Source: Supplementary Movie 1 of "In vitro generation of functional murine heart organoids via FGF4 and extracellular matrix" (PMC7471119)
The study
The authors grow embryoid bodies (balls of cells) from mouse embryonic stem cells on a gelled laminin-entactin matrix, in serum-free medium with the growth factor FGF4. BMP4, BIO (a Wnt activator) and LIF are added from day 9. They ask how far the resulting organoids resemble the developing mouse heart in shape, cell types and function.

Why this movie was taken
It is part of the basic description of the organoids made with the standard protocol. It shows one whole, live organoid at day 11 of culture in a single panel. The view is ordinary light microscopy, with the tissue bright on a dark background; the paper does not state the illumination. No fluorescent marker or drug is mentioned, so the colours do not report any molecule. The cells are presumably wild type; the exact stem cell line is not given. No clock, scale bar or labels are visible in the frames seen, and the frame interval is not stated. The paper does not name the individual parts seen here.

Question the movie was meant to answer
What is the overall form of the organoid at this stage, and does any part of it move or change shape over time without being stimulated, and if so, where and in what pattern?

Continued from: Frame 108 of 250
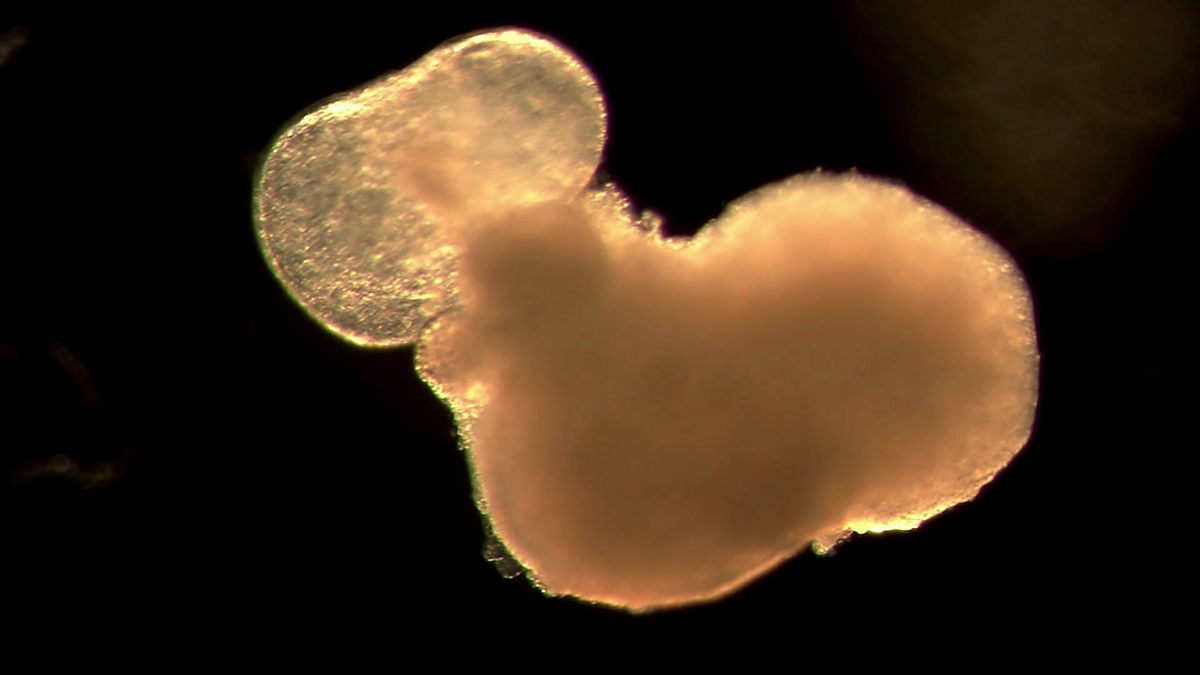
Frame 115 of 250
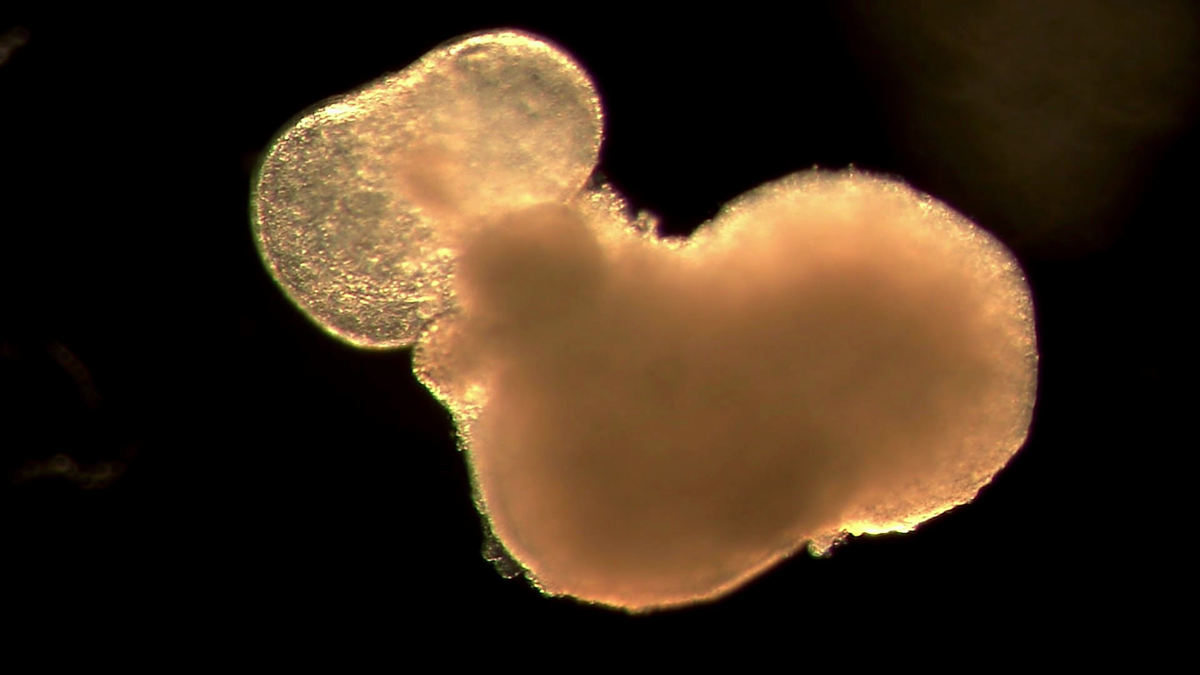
The organoid finishes the contraction that began at 107–108 and then relaxes again. The sac, its basal knob and the cleft go only slightly further away from the sac side by 109–110, so the calcium-driven shortening is probably near its peak there. From 111 the sac and far dense lobe ease back together, most of the way by 113, and only creep afterwards, as expected when cardiomyocytes clear calcium and stretched tissue recoils.

The far lobe's dipped, blurred rim rises and regains its granular detail by 109–110, while the sac is still displaced. The dip therefore ends before the organoid relaxes, which again places it in the opening phase of the beat. It may be a brief tilt as muscle begins to pull, rather than a measure of how long that muscle stays shortened.

The sac keeps its two-lobed outline throughout, still favouring passive carriage. No new beat has started by 115, consistent with the usual pause.

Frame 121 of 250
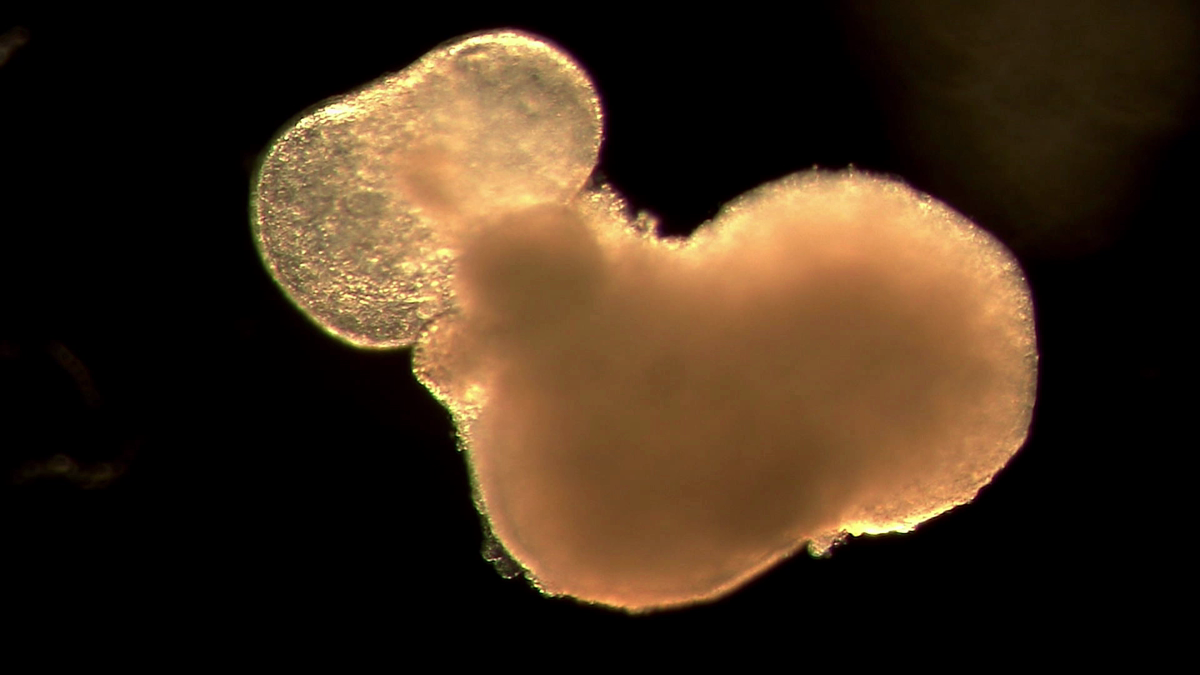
The organoid rests through this whole interval. From frame 115 to 121 the sac, the knob at its base, the cleft and the far dense lobe hold their positions apart from the faint end of the relaxation creep. The far lobe's upper rim shows no dip like that at 79, 93 and 107. The cardiomyocytes are probably at low calcium with their sarcomeres relaxed, while pacemaker-like cells drift toward threshold.

Elastic tissue probably restores the shape after each beat, because the outline at rest is the same as in the first pause. The resting place is not quite the same, however. Since that pause the sac has crept away from the level of the dense body's lower margin by about a quarter of one stroke, while the far lobe has hardly shifted and the debris has not. The organoid may be turning slightly with each beat on its loose support. The sac shows no independent squeezing between beats.

The last dip was at 107, so 14 frames have now passed without a clear new onset. This pause has reached the length of the previous one and remains within the earlier 14–16 frame range, giving further reason to doubt a steady quickening.

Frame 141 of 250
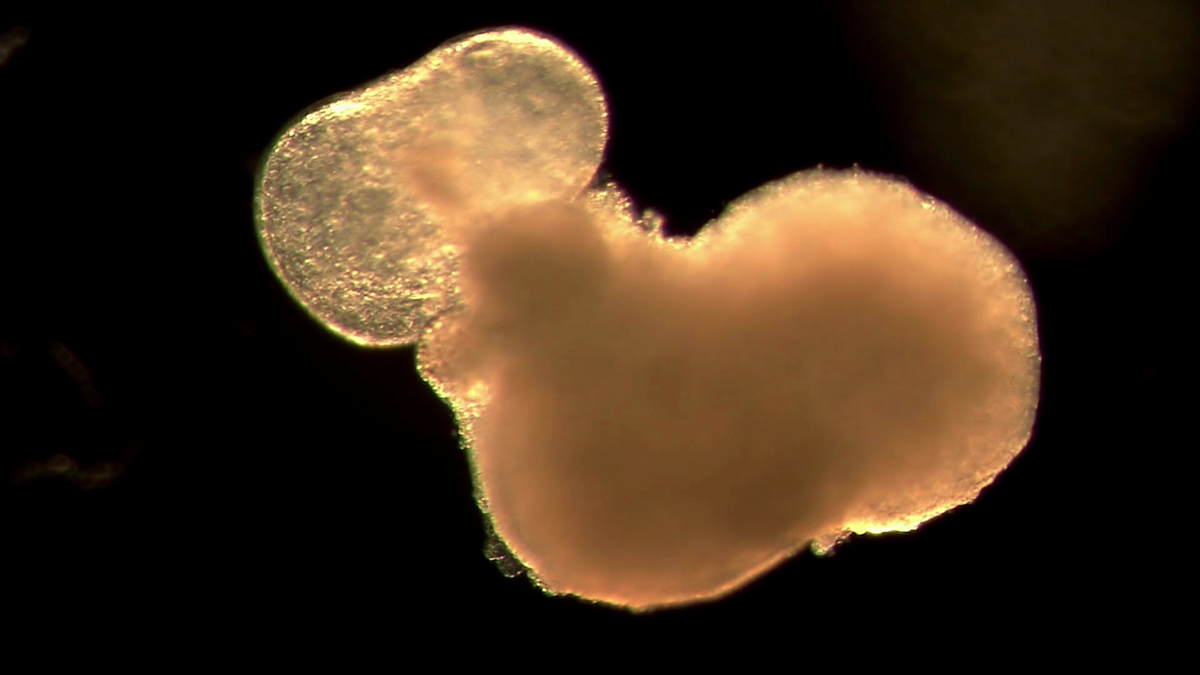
The organoid beats twice more without lasting change of form. At 123 the far dense lobe's upper rim dips while the sac has only begun to move, and by 124 the sac has made most of its stroke, the stage seen at 108. Sac and cleft are still about a quarter displaced at 128 and close to rest by 131 to 134. The cardiomyocytes probably cleared calcium over those frames while elastic tissue recoiled.

At 138 the lobe's rim dips again with the sac almost still. The sac is halfway at 139, and by 141 the crest is raised and the sac, knob and cleft are fully displaced together. This again places the dip before the sac's main movement, fitting muscle in or beneath that lobe, although a deeper contraction could still tilt it.

The intervals are about 16 frames from the dip at 107 and 15 to the next. That argues against sustained quickening and for a pacemaker with modest variation. The sac's outline still favours passive carriage.

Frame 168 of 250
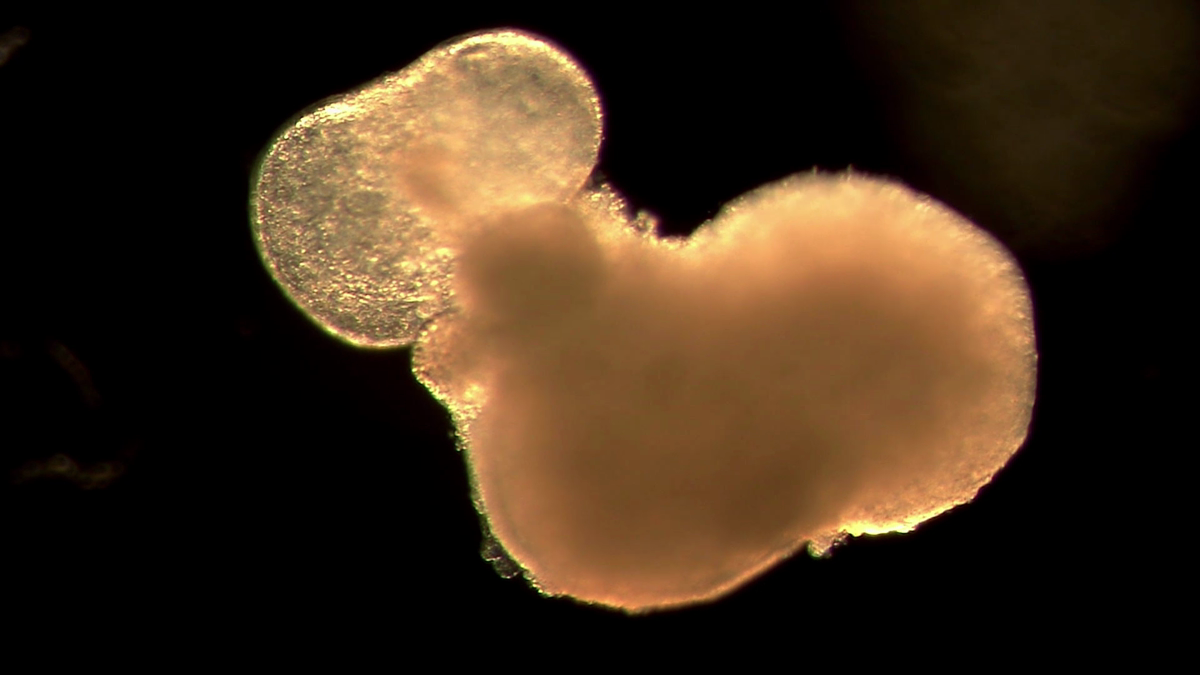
The organoid relaxes from the contraction seen at 141, completes another full beat, and begins a third. By 152 the sac and cleft are back at rest. At 154 the far dense lobe's upper rim sinks and blurs while they stay in place. By 156 the crest has mostly risen, the lobe's outer shoulder is still sunken, and the sac is almost fully displaced. The sac is about a third of the way back at 158, covers most of the return by 160, and then rests through 167 as the cardiomyocytes probably hold their calcium low.

At 168 that rim dips and softens again, with sac and cleft nearly unmoved. Because the cleft holds still during both dips, the opening movement seems local to this lobe rather than a tilt of the whole organoid. This favours muscle in or just beneath it, though deeper muscle could still pull it in.

Dips at 138, 154 and 168 give intervals of about 16 and 14 frames. From 79 to 168 the beat averages near 15 frames, so a pacemaker with modest variation fits better than progressive quickening.

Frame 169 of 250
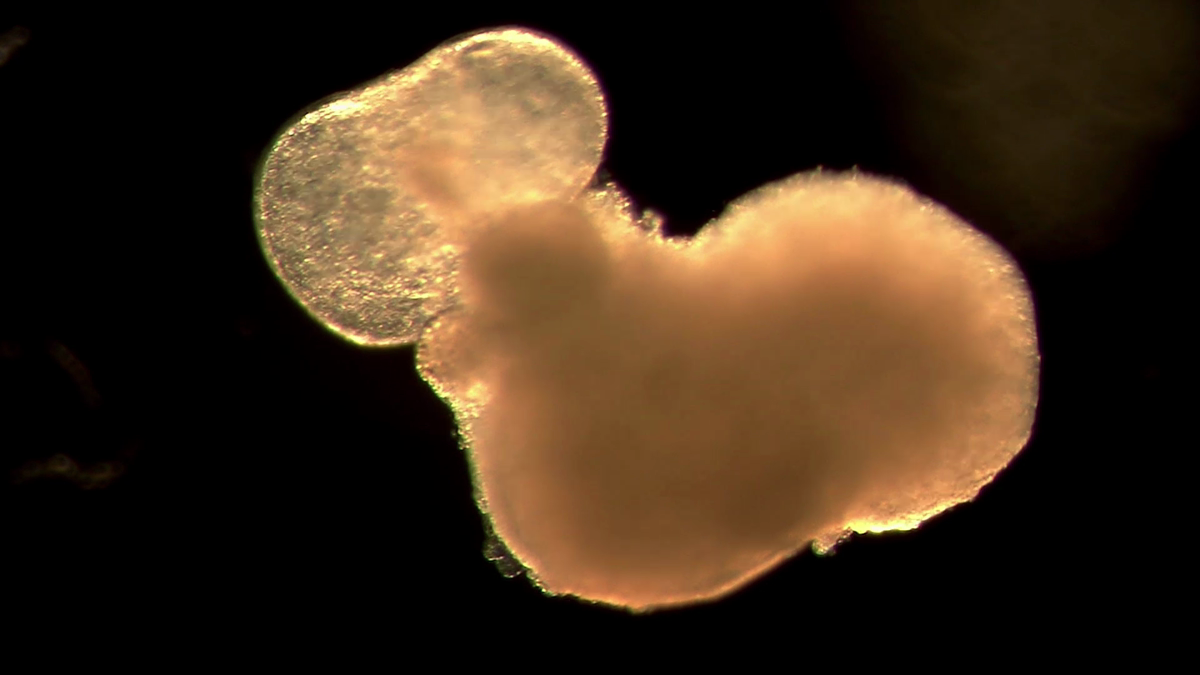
The organoid makes the main stroke of the beat that began at frame 168. The sac, its basal knob and the cleft move together away from the sac side in one step, large enough that a frame may be missing. The far dense lobe's edge shifts the same way but only about half as far, and the crest of its rim rises out of the dip while its outer shoulder sinks. The lobe therefore leads the sac again, probably while calcium release is still recruiting sarcomere shortening.

The tissue below the neck and along the dense body's lower margin moves only about 60% as far as the sac. The organoid therefore bends or pivots near this margin, perhaps because tissue there is stiffer or touches the substrate. Since the sac travels farther than the far lobe's edge, the two draw slightly closer, by less than half a percent of the organoid's length. Some overall shortening of the dense body would fit this, although a swing driven by deeper muscle would also contribute.

The sac moves almost rigidly with the knob, turning slightly with its outline preserved, which again favours passive carriage.

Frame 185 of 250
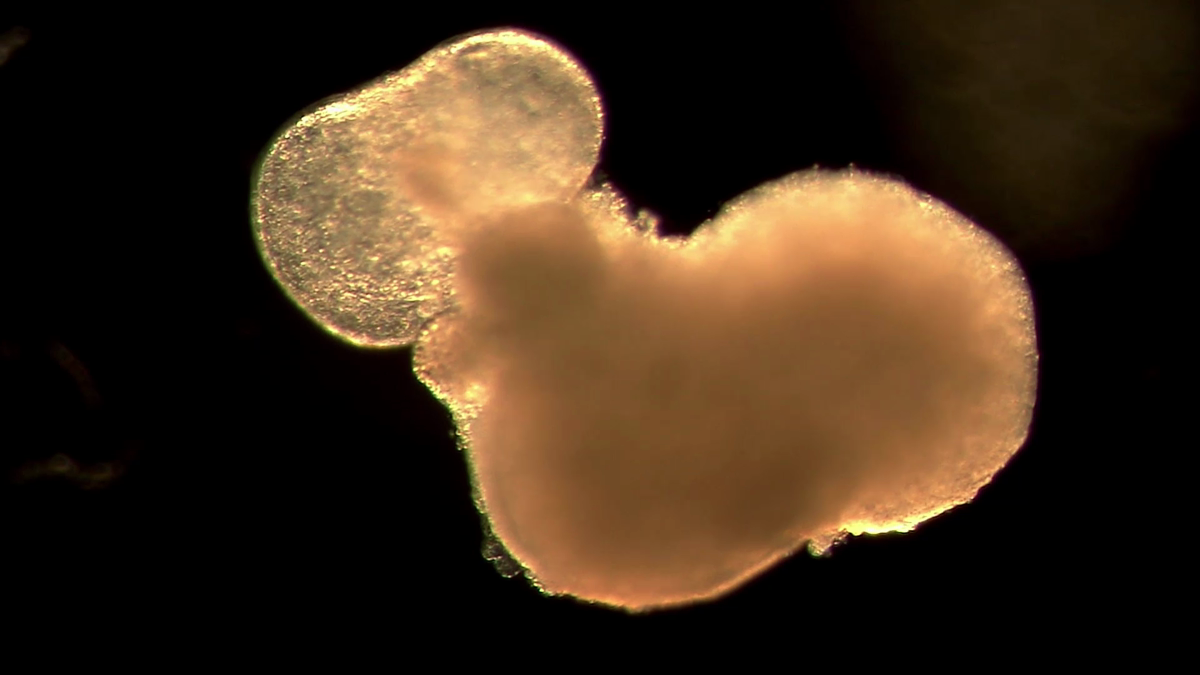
The organoid relaxes from the beat at 169, then fires again sooner than before. The sac, basal knob and cleft ease back toward the sac side, most of the way by 172 and essentially at rest by 175–177, as expected when cardiomyocytes clear calcium. At 178 the far dense lobe's upper rim sinks while the sac and cleft stay in place. By 180 all three are displaced again to about the same extent as at 169–170. They are about half-way back by 182 and nearly at rest by 185.

The dips at 168 and 178 are only about 10 frames apart, or 11 if a frame is missing at 169, well below the earlier 14–16. An uneven pacemaker or an early extra beat could explain this. The similar excursion suggests that the muscle had recovered enough to shorten nearly normally. One short interval does not show sustained quickening.

The early beat starts with the same local dip as the others, so it probably arises from the same region. The sac again keeps its outline, consistent with passive carriage.

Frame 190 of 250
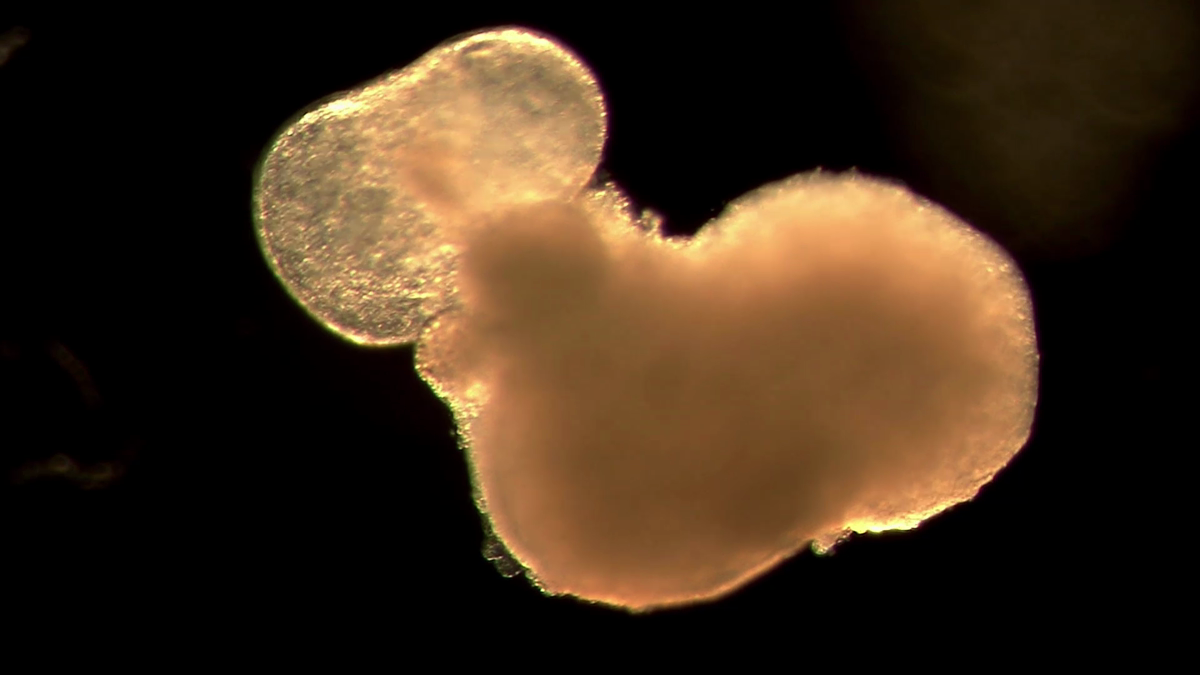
The organoid starts another beat after a short rest. Sac, cleft and far dense lobe hold nearly still through frame 188, probably with the cardiomyocytes at low calcium. At 189 the far lobe's upper rim sinks and softens while the sac stays almost in place. By 190 the crest is already rising, the lobe's outer shoulder is sunken, and the sac, knob and cleft have made most of their stroke away from the sac side. The dense lobe has again led by about one frame, fitting muscle in or beneath it that tugs a passive sac, though a deeper source remains possible.

The dips at 168, 178 and 189 are about 10 and 11 frames apart instead of 15. A lone extra beat, which I offered earlier, now looks less likely, since a normal or longer pause would usually follow. The pacemaker has probably sped up for now. Lost frames could mimic this only if several vanished in each rest.

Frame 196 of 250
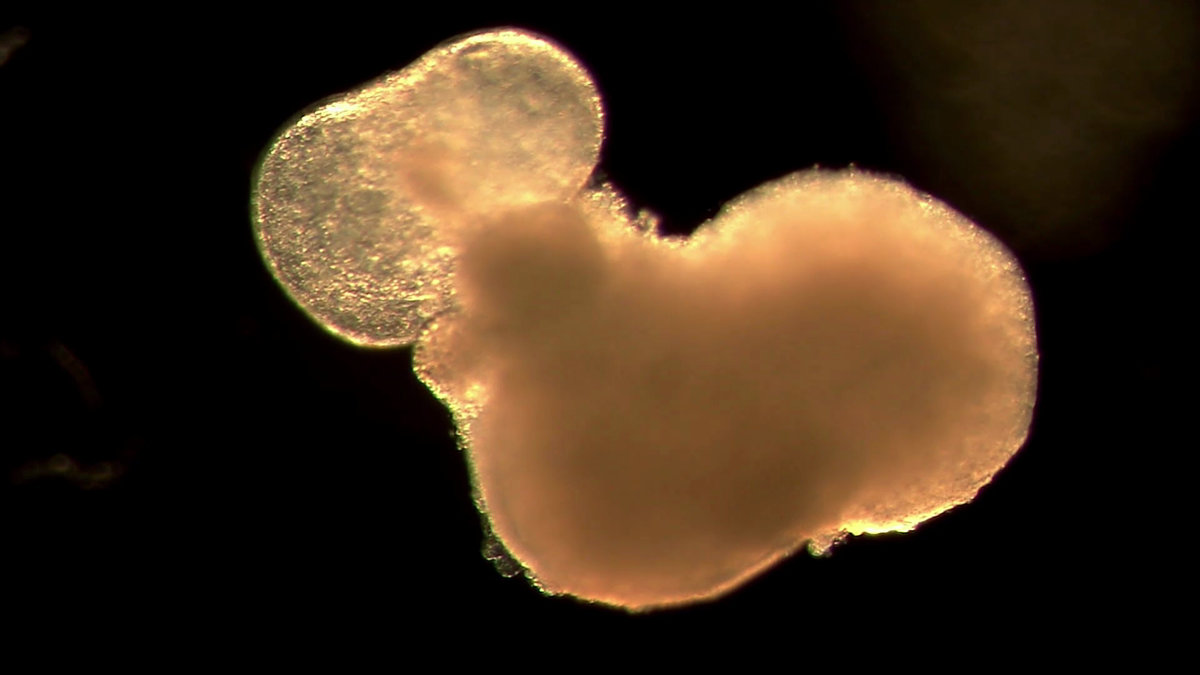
The organoid completes the contraction that began at frame 189 and relaxes almost to rest. The sac, its basal knob and the cleft travel only slightly further away from the sac side, peaking around 191–192, while the far dense lobe's rim rises and its surface granules sharpen. From 193 they ease back together, most of the way by 194, with little movement left by 195–196. This probably reflects cardiomyocytes clearing calcium as stretched tissue recoils. The rim stays sharp throughout relaxation, again tying the dip to the start of a beat, and the sac keeps its outline, consistent with passive carriage.

This relaxation takes about as long as those of the earlier, slower beats. If the rhythm has sped up, the time probably came mainly out of the rest, as when pacemaker-like cells reach threshold sooner; in the intact heart, too, faster rates mostly shorten diastole. No new dip appears by 196, only seven frames after the last, so this cycle cannot yet confirm the faster rate.

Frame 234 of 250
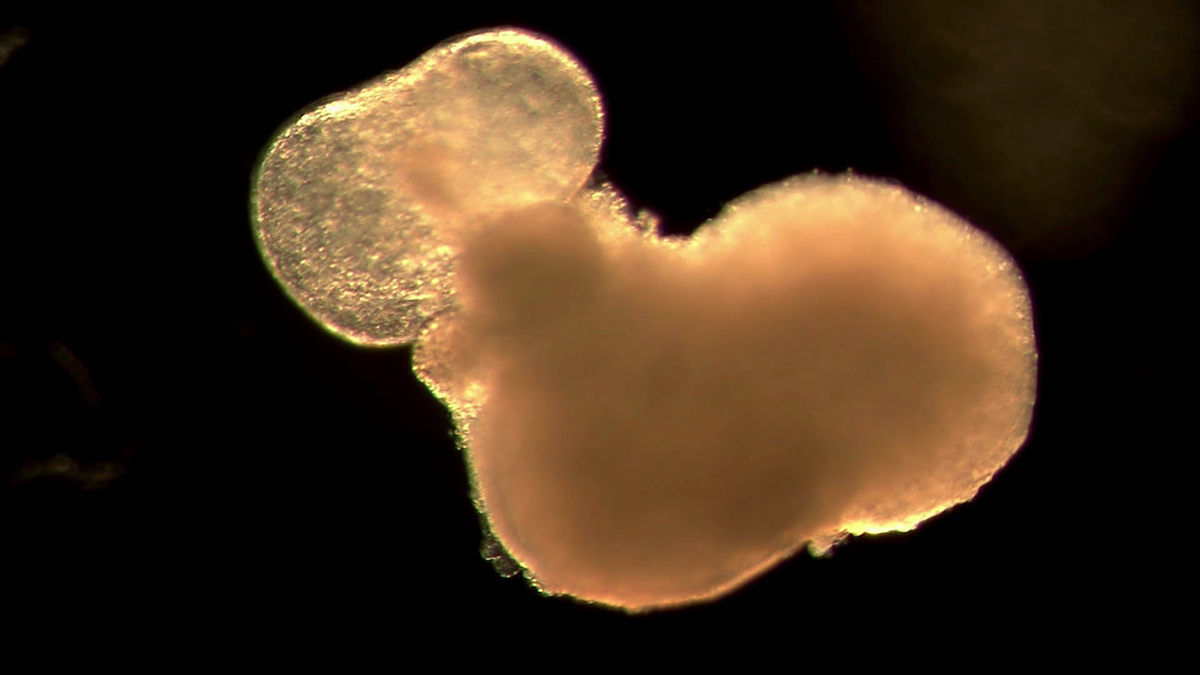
The organoid completes three full beats and begins a fourth, with shorter rests than early in the movie. The far dense lobe's upper rim dips near 199–200 and again near 210–211, and each time the sac, knob and cleft follow, reaching their farthest point near 202 and 212. At 222 the rim begins to flatten and sink while the sac and cleft keep their resting position. By 224 sac, knob and cleft are displaced away from the sac side, with the lobe's outer shoulder still sunken. The rim is raised at 226, when the sac is already about half-way back, and the tissue eases to rest by about 230. At 234 the rim sinks again ahead of the sac, consistent with muscle in or beneath this lobe starting the pull, though deeper muscle remains possible.

Since the dip at 189, onsets have come about 10–12 frames apart, against an earlier average near 15. The faster rhythm is therefore sustained, with relaxation still taking several frames and rest giving up most of the time. Pacemaker-like cells may be reaching threshold sooner, perhaps through warming, which speeds the beating of human stem-cell-derived cardiomyocytes (PMC10098744), or slow changes in their ion currents, but the frames show no cause.

